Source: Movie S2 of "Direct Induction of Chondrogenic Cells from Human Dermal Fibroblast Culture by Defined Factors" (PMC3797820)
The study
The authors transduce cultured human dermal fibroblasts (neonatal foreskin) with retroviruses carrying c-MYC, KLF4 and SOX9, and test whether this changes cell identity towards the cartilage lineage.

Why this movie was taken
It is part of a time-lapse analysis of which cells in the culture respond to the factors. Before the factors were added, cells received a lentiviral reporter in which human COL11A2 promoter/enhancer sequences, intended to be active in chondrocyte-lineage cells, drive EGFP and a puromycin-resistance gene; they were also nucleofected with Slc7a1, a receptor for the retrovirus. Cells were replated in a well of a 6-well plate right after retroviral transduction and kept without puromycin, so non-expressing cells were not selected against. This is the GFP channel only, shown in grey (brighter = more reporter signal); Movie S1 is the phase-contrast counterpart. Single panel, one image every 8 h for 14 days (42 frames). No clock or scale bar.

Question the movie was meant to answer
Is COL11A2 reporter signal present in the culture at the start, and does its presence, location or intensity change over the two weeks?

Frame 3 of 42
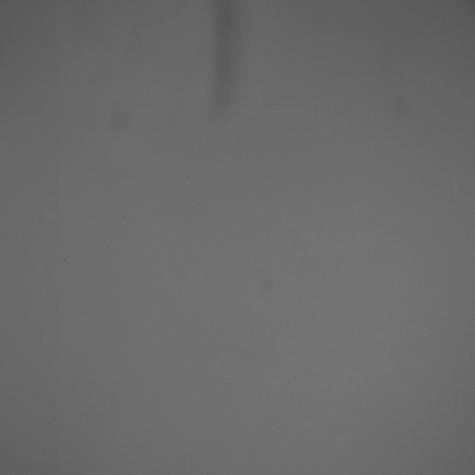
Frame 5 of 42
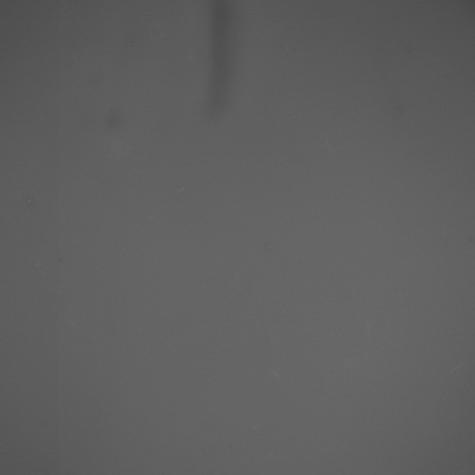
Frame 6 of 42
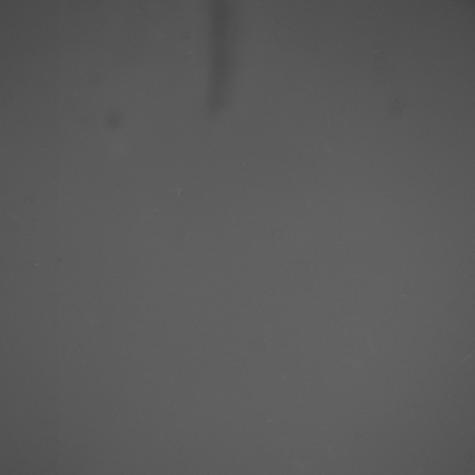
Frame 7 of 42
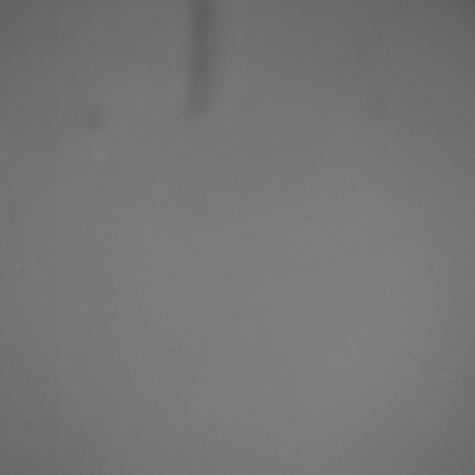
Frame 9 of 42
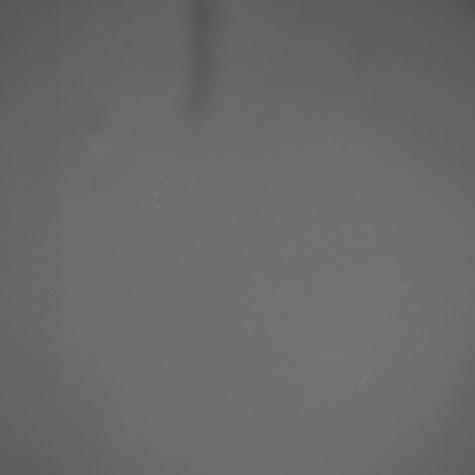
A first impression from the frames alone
The reporter is traceable in the founder before a colony exists, so the responding lineage may be set apart within the first two days. Seen: a trace over one small cell (frames 3-6, near the detection limit), then four or five marked small cells (frame 7) and about a dozen (frame 9), at the place where the only strong colony later grows. Established: retroviral factors need division, integration and expression before they can act. Inference: if the trace is real EGFP, the COL11A2 enhancer is engaged almost as soon as SOX9 could be present, not after a long multi-step conversion. The founder could be unusual beforehand (small, fast-cycling, progenitor-like), could have a high SOX9 dose, or could carry several or favourably integrated reporter copies. The last option would make the rarity a property of the reporter and not of the cell.

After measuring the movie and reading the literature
Cartilage reporter glimmers before its colony exists
In the one colony that could be followed, the small cell that appears to found it carries a faint cartilage-reporter glow about two to three days after three reprogramming genes were added, earlier than the paper reports, but the movie cannot show that the cell was committed or that the glow is not a leaky reporter.

What cannot be tested comes first. There is one GFP movie, one field and one strong colony. No reporter-only time lapse, second channel, integration count or dense tracking exists, so commitment and cause are untested.

What is seen, in 1 colony of 1: a small cell under the future colony carries a faint GFP trace in frames 3-6, and 4 of 4 central daughters carry it in frame 7. Compared with cell-free positions the trace stands out from frame 3. Compared with other cells it is not unique at first (2 of 100 and 8 of 101 score as high in frames 3 and 4) but nearly so afterwards (1 of 121 in frame 5, 0 of 102 in frame 6).

Two controls matter. A neighbouring compact colony of similar small cells has GFP in 0-3% of cells in frames 9-13, against 53-68% in the marked colony; crowding or cell size does not create the signal. And the frame-6 signal, pasted into frame 1 and recompressed, is recovered in 60 of 60 trials, while the six cells near the founder's expected position there stay below threshold. The signal therefore rose between frame 1 and frames 5-6. A signal half as strong or less could have been missed.

Against a simple story, brightness per cell is not constant: it halves between frames 7 and 11 and then recovers, and summed GFP in frames 8-9 is within scatter. Still, the total rises several fold by frame 13 as the cells multiply, which inheritance alone cannot give. Other cells are equally bright early and give no bright colony in view, so early glow is not a predictor of fate.

The source paper backtracked 23 nodules, found the starting cells negative, and put onset at 5-7 days with none at 3 days. Its figure shows this same field, with "5 days" at about frame 11. By either clock, this lineage is detectably marked by days 2.3-3.7. That refines the onset for one colony; it does not overturn the GFP-negative origin, which frame 1 supports.

Whether the lineage was set apart early remains open. The reporter leaks: 107 resistant colonies formed with DsRed and 91 with SOX5/6/9 (Fig 1D). A favourable integration could make one clone visible sooner. Eight-hour gaps leave clonality uncertain.

Faint reporter onset near day 2 is known in cardiac conversion (PMC5983785), and early founders in pluripotent reprogramming. What remains new is one human chondrogenic case, earlier than its own paper states.

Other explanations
1. Leaky, permissive or multi-copy reporter integration makes this clone visible early: about 0.35. For: 107 puromycin-resistant colonies with DsRed in place of the factors and 91 with SOX5/6/9; authors suggest aberrant reporter expression (Fig 1D); some day-14 nodules lack GFP; the dark compact colony here. Against: the signal rises after frame 1; the colony becomes a bright multilayer nodule, whereas the DsRed colonies were fibroblastic. Leak and later induction may both hold.
2. Autofluorescence: about 0.05 for frames 5-9, about 0.2 for frame 3. For: similar faint signal in spread and spindle cells. Against: kept through repeated divisions in one lineage, absent from the dark colony.
3. Compression noise: about 0.1 in frames 3-4, negligible from frame 6.
4. Mistracking or more than one founder: about 0.25. One cell in frame 5 and four in frame 7 needs two divisions in 16 h; a second rod-shaped cell lies about 20 px away in frame 2.
5. Unusual starting cell (small, fast-cycling): cannot tell. The dark colony shows compact growth can occur without reporter signal.

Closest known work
Nearest: PMC5983785 (opened, passages): retroviral Gata4/Mef2c/Tbx5 in mouse fibroblasts; faint alpha-MHC-GFP first from day 2 after infection, brightening gradually; 39 of 95 positive cells divided within 48 h. Same: a faint lineage reporter about 2 days after retroviral factors, in dividing cells. Differs: cardiac, mouse, many cells.
PMC3797820 (opened; source): same lineage, onset given as 5-7 days.
PMC4053948 (opened, passages; commentary): iPSC founders can commit at the first division, with whole progeny converting 7-14 days later. Differs: pluripotency, many colonies.
PMC3332490 (opened, abstract): mouse version of this conversion; no early reporter timing.
Left as new: only that one human c-MYC/KLF4/SOX9 colony shows COL11A2 reporter at the one-to-four-cell stage, earlier than its own paper states. Primary papers behind the commentary were not retrieved.

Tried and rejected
- Withdrawn on checking: "brightness per cell stays flat in frames 6-13". That used only peaks above a threshold. Unselected cells dip to about half and recover.
- Withdrawn: that late brightening may reflect accumulation rather than further activation; per-cell recovery begins by frame 12-14, and cell layering was not measured.
- Summed GFP in a check swung from 20 to 623 in early frames; redone with three backgrounds and eight null discs; frames 8-9 remain inconclusive.
- Automatic segmentation missed the founder in frames 5-6; redone with fixed positions.
- "Early GFP predicts a colony" rejected: other equally bright early cells gave no bright colony in view. These were not tracked individually to the end.
- Absolute grey level unusable; disc means after frame 12 in a check carry an offset of about -1.5.

